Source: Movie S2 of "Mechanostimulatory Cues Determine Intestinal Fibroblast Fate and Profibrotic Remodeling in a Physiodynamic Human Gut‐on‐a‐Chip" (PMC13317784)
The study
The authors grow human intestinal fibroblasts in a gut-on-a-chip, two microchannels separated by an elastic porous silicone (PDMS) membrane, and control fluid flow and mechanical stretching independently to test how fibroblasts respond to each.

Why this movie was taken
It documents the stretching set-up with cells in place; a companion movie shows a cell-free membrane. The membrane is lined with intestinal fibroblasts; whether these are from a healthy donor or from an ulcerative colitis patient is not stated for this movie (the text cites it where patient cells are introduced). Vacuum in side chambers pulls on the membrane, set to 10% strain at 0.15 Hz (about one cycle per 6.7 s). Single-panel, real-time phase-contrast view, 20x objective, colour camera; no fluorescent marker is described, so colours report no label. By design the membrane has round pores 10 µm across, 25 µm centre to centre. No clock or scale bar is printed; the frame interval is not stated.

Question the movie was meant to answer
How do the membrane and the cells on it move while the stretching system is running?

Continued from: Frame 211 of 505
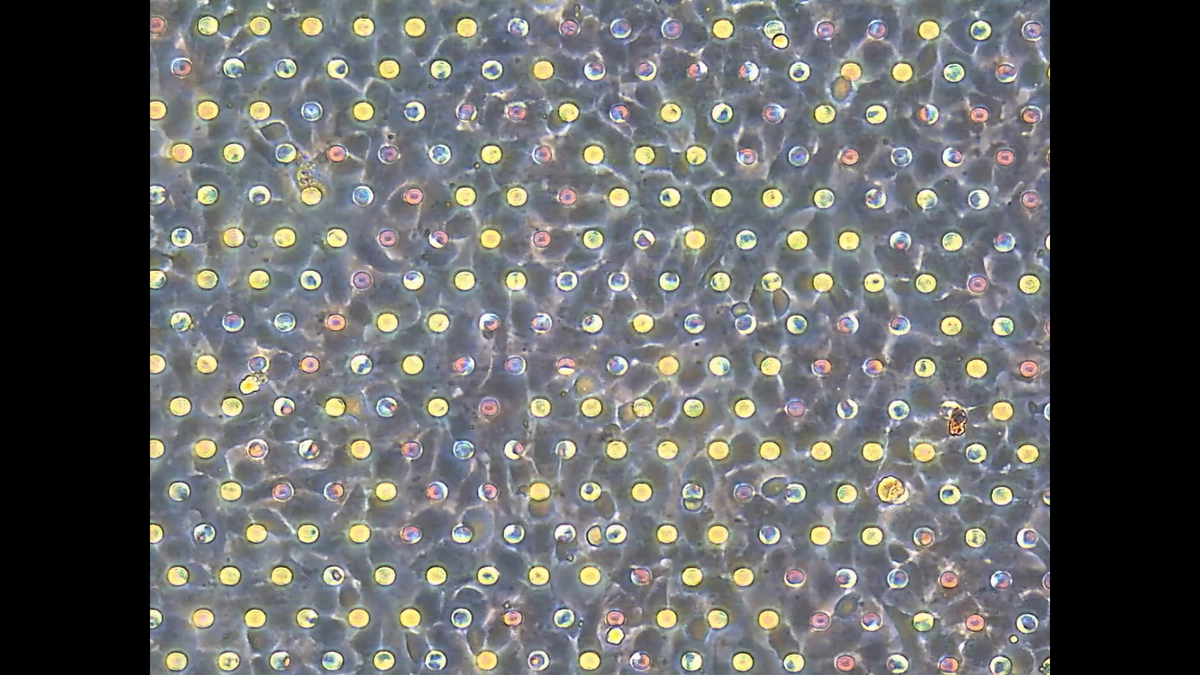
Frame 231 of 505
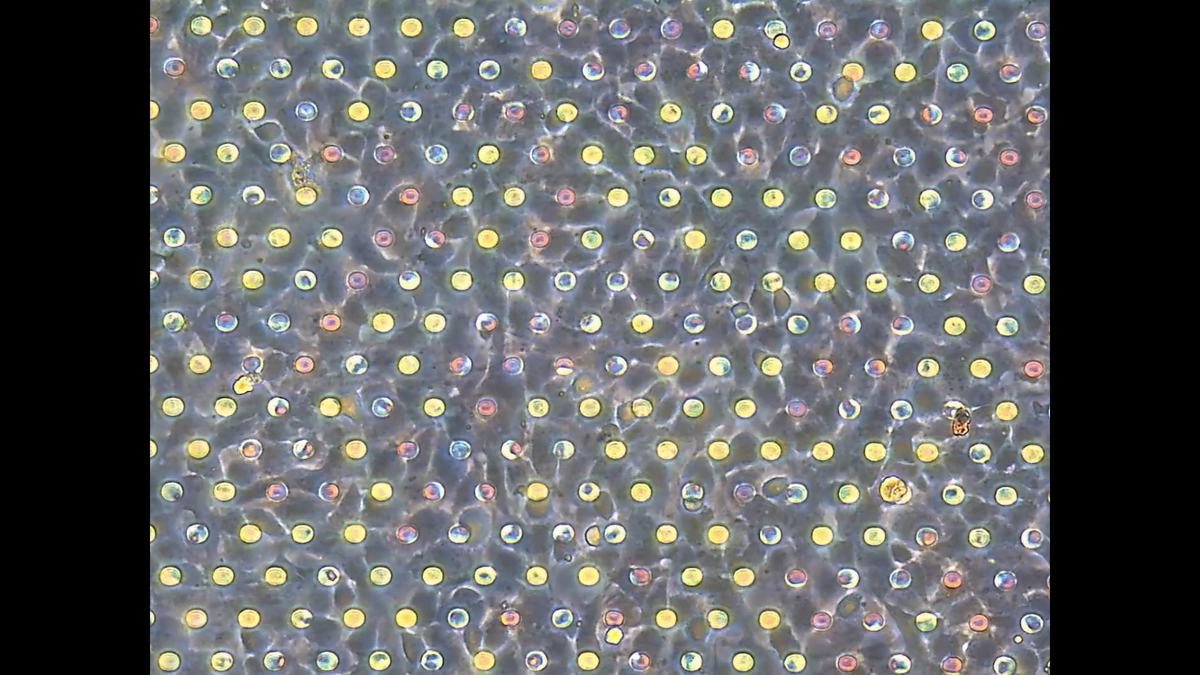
The second pull has brought the fibroblasts close to the top of their stretch again. They gained roughly another 1.4% in length along the pull, reaching about 5.3% above rest. Somewhat more of that came in the first half of the interval, and the pores are now moving outward at about half the earlier rate. The same slowdown came about 160 frames earlier, at the same strain, which supports the estimated cycle length and again leaves the strain in view well below the set 10%.

The matching course suggests that the vacuum and PDMS tension set a repeatable limit, with no measurable creep after one cycle. Row spacing is unchanged, the pores are oval again, and borders and granular bodies remain beside the same pores, so adhesions probably held under this second load.

In some cells Piezo1 currents inactivate quickly under sustained force, whereas in native endothelium they persist [PMC7539531]. Whether these fibroblasts would sense mainly each rise in tension or also the time spent near the peak is unknown; nothing here can test that.

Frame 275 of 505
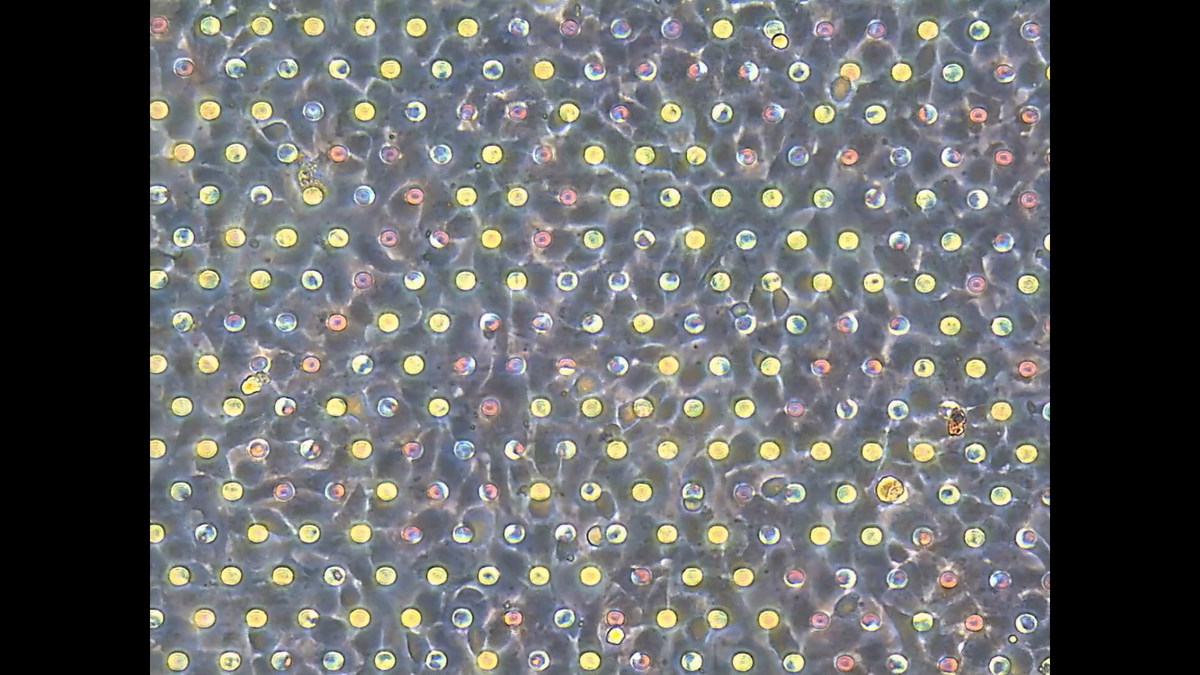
The second pull has peaked and the recoiling membrane is now shortening the fibroblasts again. The cells first crept outward by only about 0.2%, putting this peak near 5.5%, the same as the first, then hardly moved before shortening at a growing rate. Pore spacing along the pull ends about 1.8% shorter than at the start of the interval, leaving roughly 3.5% of stretch. The first cycle had this strain about 160 frames earlier, which agrees with the period seen during loading.

The turn is rounded rather than abrupt, perhaps because the vacuum is ramped smoothly or takes time to vent, so the cells remain near peak load for roughly a second if the set rate holds.

Borders and granular bodies start back beside the same pores with no visible lag. Fibroblast tension may relax slightly during such a hold, as in other cells, but membrane recoil would hide it. Unloading therefore repeats as faithfully as loading, with adhesions apparently intact.

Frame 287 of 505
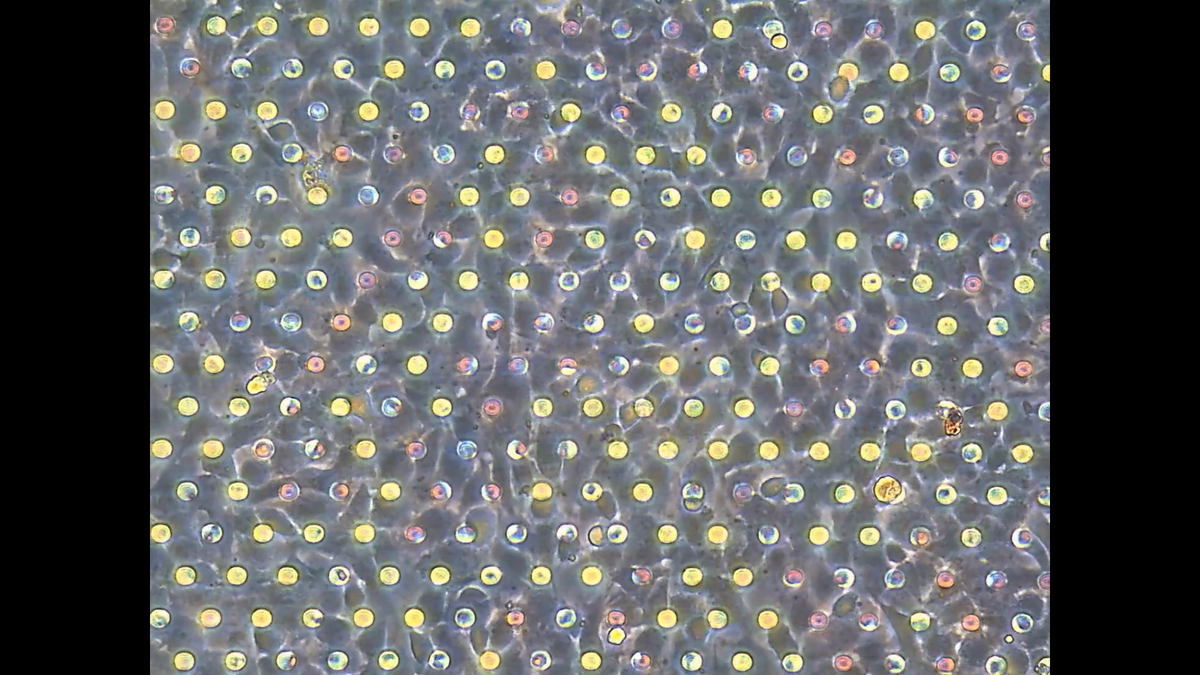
The second release continues, and the recoiling membrane shortens the fibroblasts at a nearly steady rate. Pore spacing along the pull falls by a little over 1%, leaving roughly 2.3% of stretch. The first release passed through this level about 160 frames earlier at a similar rate, so loading history has had no measurable effect on recoil.

If the pump runs at its set rate and pores sit at their designed spacing, the farthest-travelling cells are carried inward about 3.5 µm in roughly half a second. Fibroblasts elsewhere crawl at a micrometre per minute or less, so neither migration nor active contraction explains this motion.

Borders, pore contents and granular bodies ride with the same pores, and row spacing is unchanged, so adhesions show no visible slip. As cell tension falls, stretch-activated channels would have less drive to open and talin could refold, as in other cells; neither is visible here.

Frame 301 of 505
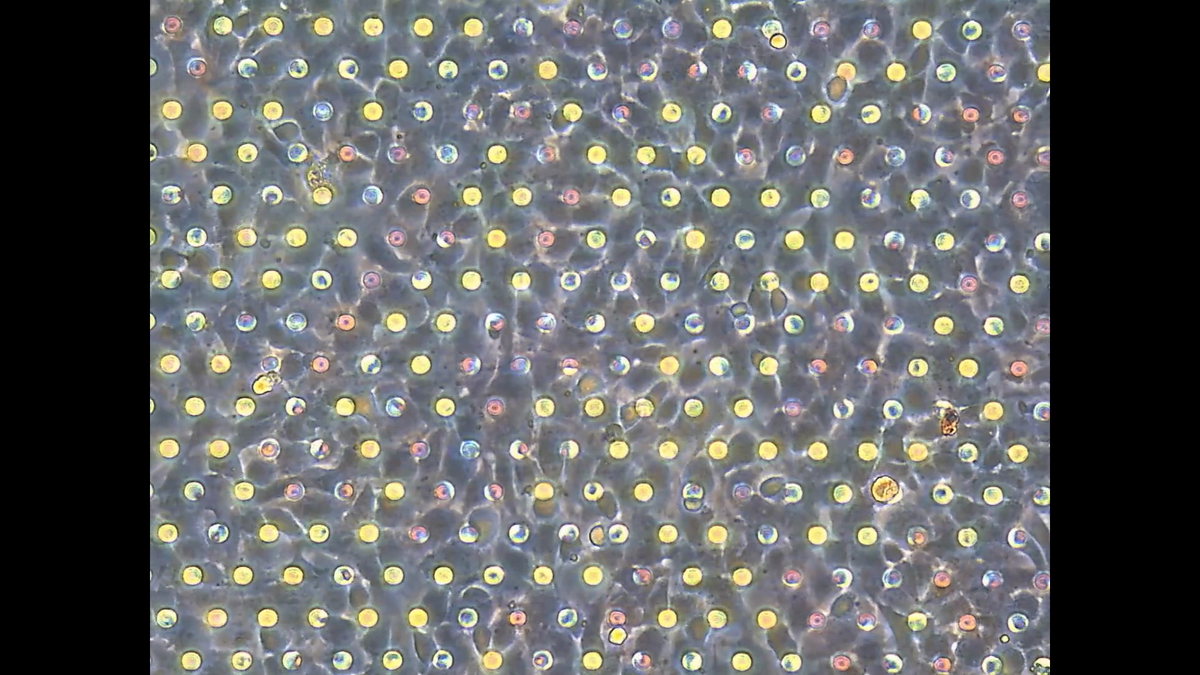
The membrane is still recoiling and shortening the fibroblasts at a nearly steady rate, with no sign yet of the pause at rest. Pore spacing along the pull falls by about another 1.4%, leaving a little under 1% of stretch. The first release reached this level about 160 frames earlier, so the unloading path and the estimated period both repeat.

Row spacing does not change, so the cells lose area roughly in proportion to length. At this speed they probably keep nearly constant volume, so they should thicken very slightly while spare membrane folds back; neither can be resolved in this view from above.

Borders and pore contents return with the same pores, without wrinkling or gaps. The refractile bodies also keep pace through this second release, so they are probably stuck to the layer or membrane rather than floating above it. Like the borders, they show where the substrate goes, but reveal nothing about active cell contraction.

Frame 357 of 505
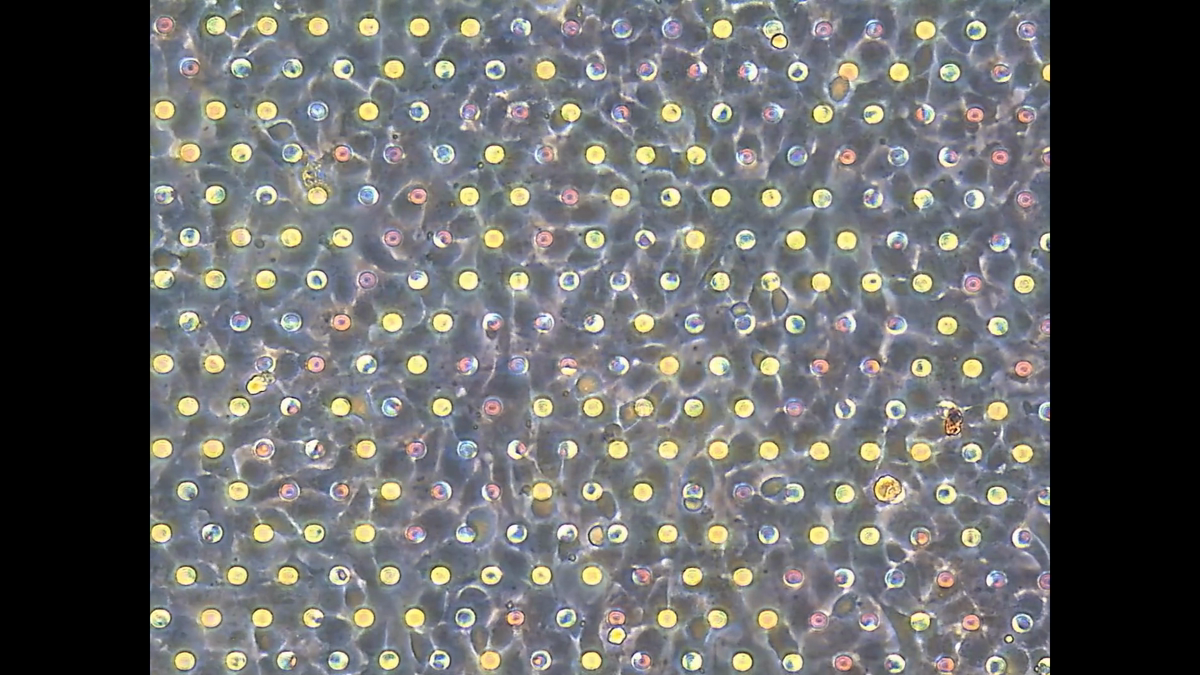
The fibroblasts have completed a second cycle and a third pull is lengthening them. The membrane recoiled more slowly, paused briefly within about a tenth of a percent of its original spacing, then reversed and sped up. Pore spacing along the pull is now roughly 2.3% above rest, with row spacing unchanged.

This level and direction of motion match those about 160 and 320 frames ago, so the cycle takes close to 160 frames. At the set 0.15 Hz that gives 24 frames per second, a common video rate, which supports real-time playback. Nine pulls a minute is a setting used in gut chips to mimic peristalsis [PMC9865814]; slow waves in the human colon are commonly described at 2–6 and 9–14 a minute [PMC8520224].

Borders, pore contents and granular bodies return beside the same pores, so neither slip nor creep has built up over two cycles. In other cells, stress fibres realign when cycles outpace their tension relaxation; here, with such short rests, the fibroblasts probably have little time to recover between loads, but no realignment shows.

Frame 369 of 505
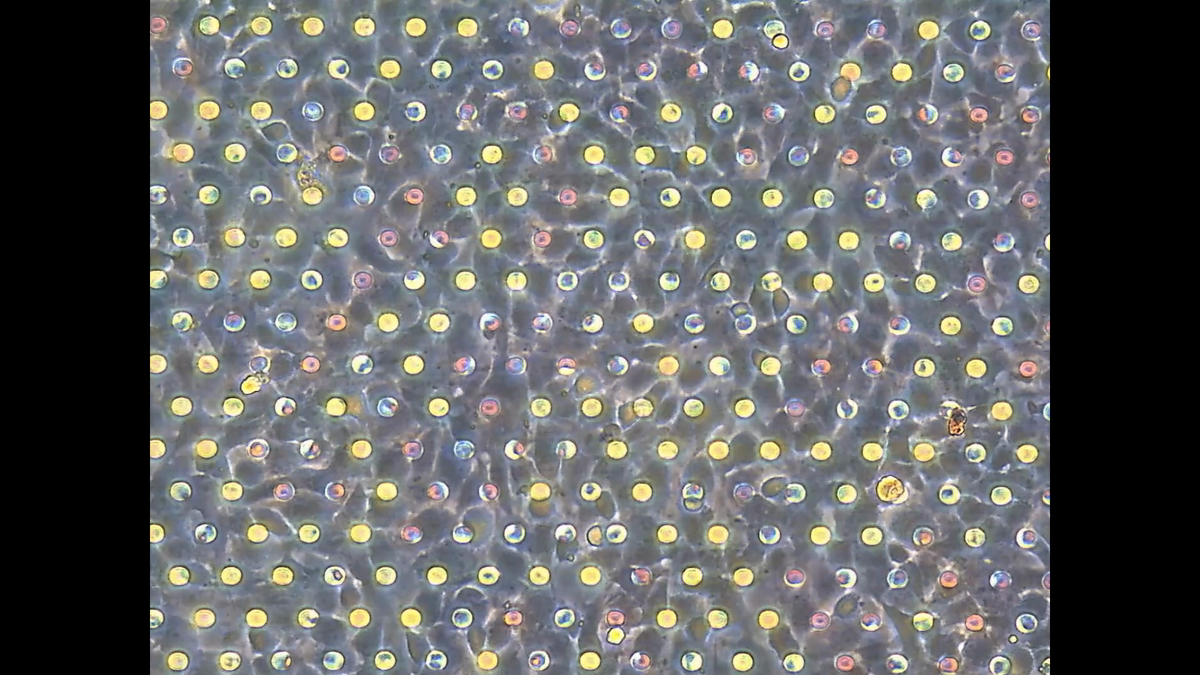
The third pull is still lengthening the fibroblasts, smoothly and with no slowing yet. Pore spacing along the stretch axis gains about another 1.4%, reaching roughly 3.6% above rest, while row spacing stays the same. The first two pulls reached about this level roughly 320 and 160 frames earlier, so each load repeats in both timing and size. If the pump runs at its set rate, the cells are being strained at about 2.7% per second.

Because the sheet lengthens without narrowing, a cell's share of the load depends on its orientation: stress fibres along the pull take nearly all of it, while those across it are hardly strained. In other fibroblasts, fibres under cyclic stretch turn over hours toward that low-strain direction [PMC3241701], which here would probably run along the channel. No such turning shows.

Borders, pore contents and granular bodies again keep their places beside the same pores, so a third loading has exposed no visible slip or gap between cells.

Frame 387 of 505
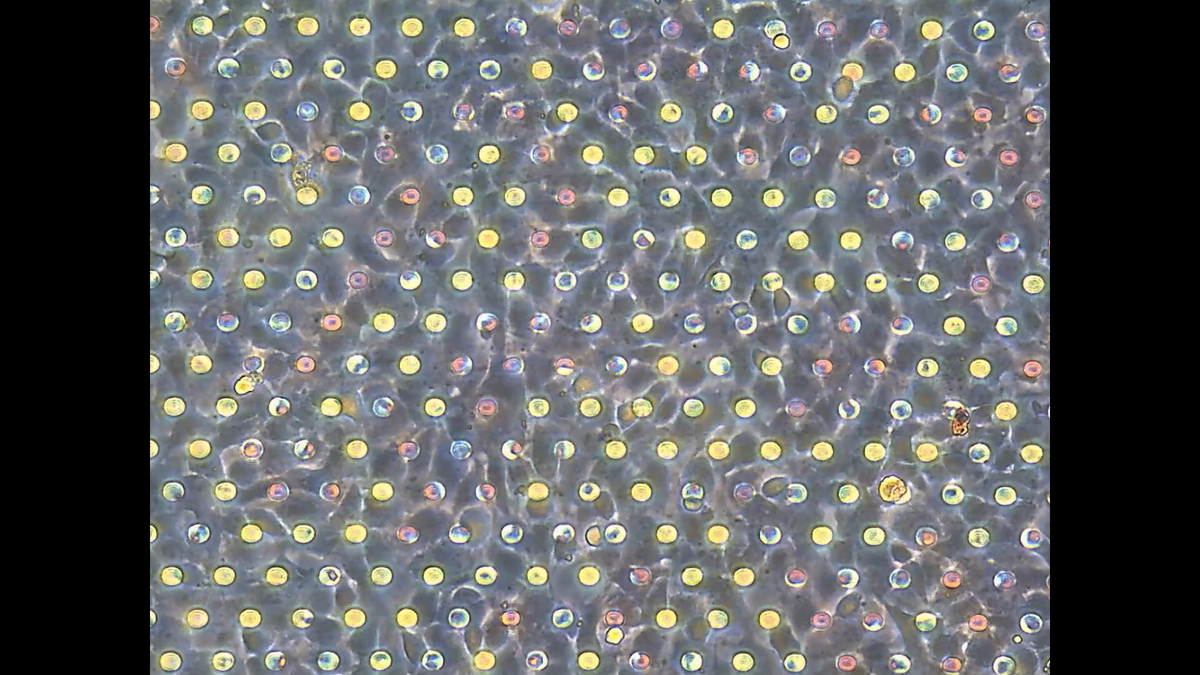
The third pull is beginning to slow as it brings the fibroblasts toward full stretch again. Pore spacing along the pull gains roughly another 1.4%, reaching about 5% above rest. That gain took half as many frames again as the same gain in the last interval, but the pores are still moving outward at the end, so the peak has not been reached. The second pull stood at this strain about 160 frames earlier and was slowing in the same way, so the third load keeps to the same course, still well below the set 10%.

Cell borders draw out with the oval pores and stay beside them, row spacing holds, and no gaps open where neighbours meet. Cell–cell contacts as well as matrix adhesions therefore seem to withstand this load. In other fibroblast layers, cadherins link neighbouring actin networks, and stretch reaching the nucleus can promote YAP entry. Neither is visible here, but three closely matching pulls mean that any such pathway would receive a regular input set by the device rather than by the cells.

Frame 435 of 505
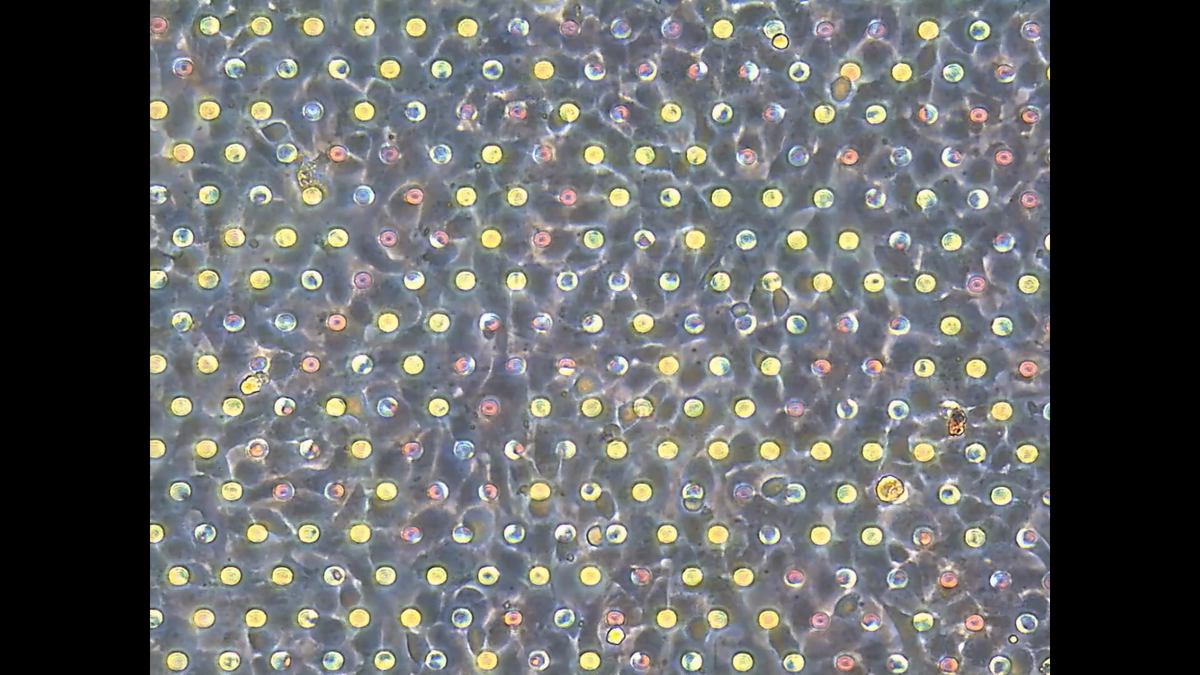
The fibroblasts have passed their third peak, and the recoiling membrane has begun to shorten them again. They first gained about another 0.5%, peaking near 5.5% as in the first two cycles, stayed close to that peak for roughly half the interval, then shortened at a growing rate. Pore spacing along the pull ends about 1.4% below its value at the start of the interval, leaving roughly 3.6% of stretch. The second release stood near this strain about 160 frames earlier, so the rounded turn repeats in both timing and size.

Cell borders, pore contents and granular bodies start back beside the same pores, with row spacing unchanged and no gaps, so three peak loads have caused no visible detachment.

In other fibroblasts, tension on integrins bound to stiff, pre-strained matrix can free TGF-β from its latent complex, linking stretch to fibrosis. Whether these cells have enough matrix for that is unknown, and phase contrast cannot show it.

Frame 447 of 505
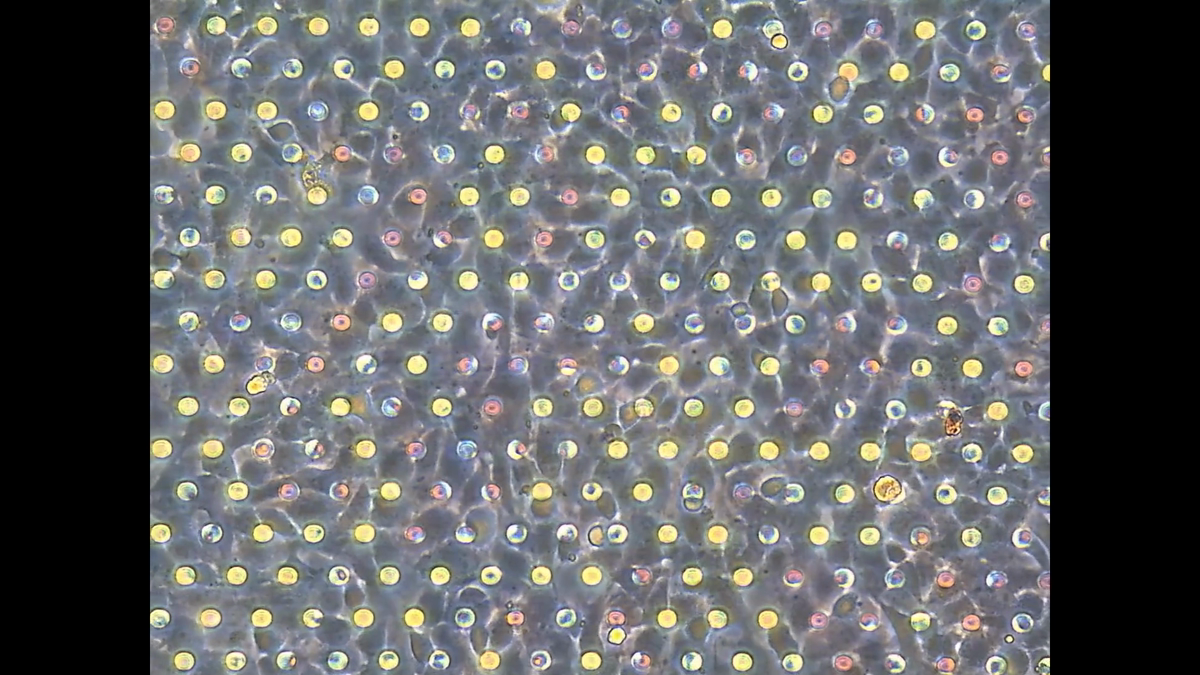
The third release continues, and the recoiling membrane keeps shortening the fibroblasts at a steady, slightly faster rate. Pore spacing along the pull falls by about 1.4%, leaving roughly 2.3% of stretch, while row spacing does not change. The second release reached this level 160 frames earlier, so the recoil again repeats.

Borders, pore contents and granular bodies return with the same pores, and the layer changes only slightly in sharpness, so the motion is mostly within the membrane plane. This matters for separating stretch from flow. Using the designed pore spacing and set pump rate, the fastest cells here move only about 8 µm per second. In a channel a few hundred micrometres high, dragging through medium at that speed should create very little shear, probably well below typical gut-chip perfusion. The main load that the cells' adhesions and cytoskeleton receive in this cycle is therefore probably strain itself, although the movie measures neither flow nor signalling.

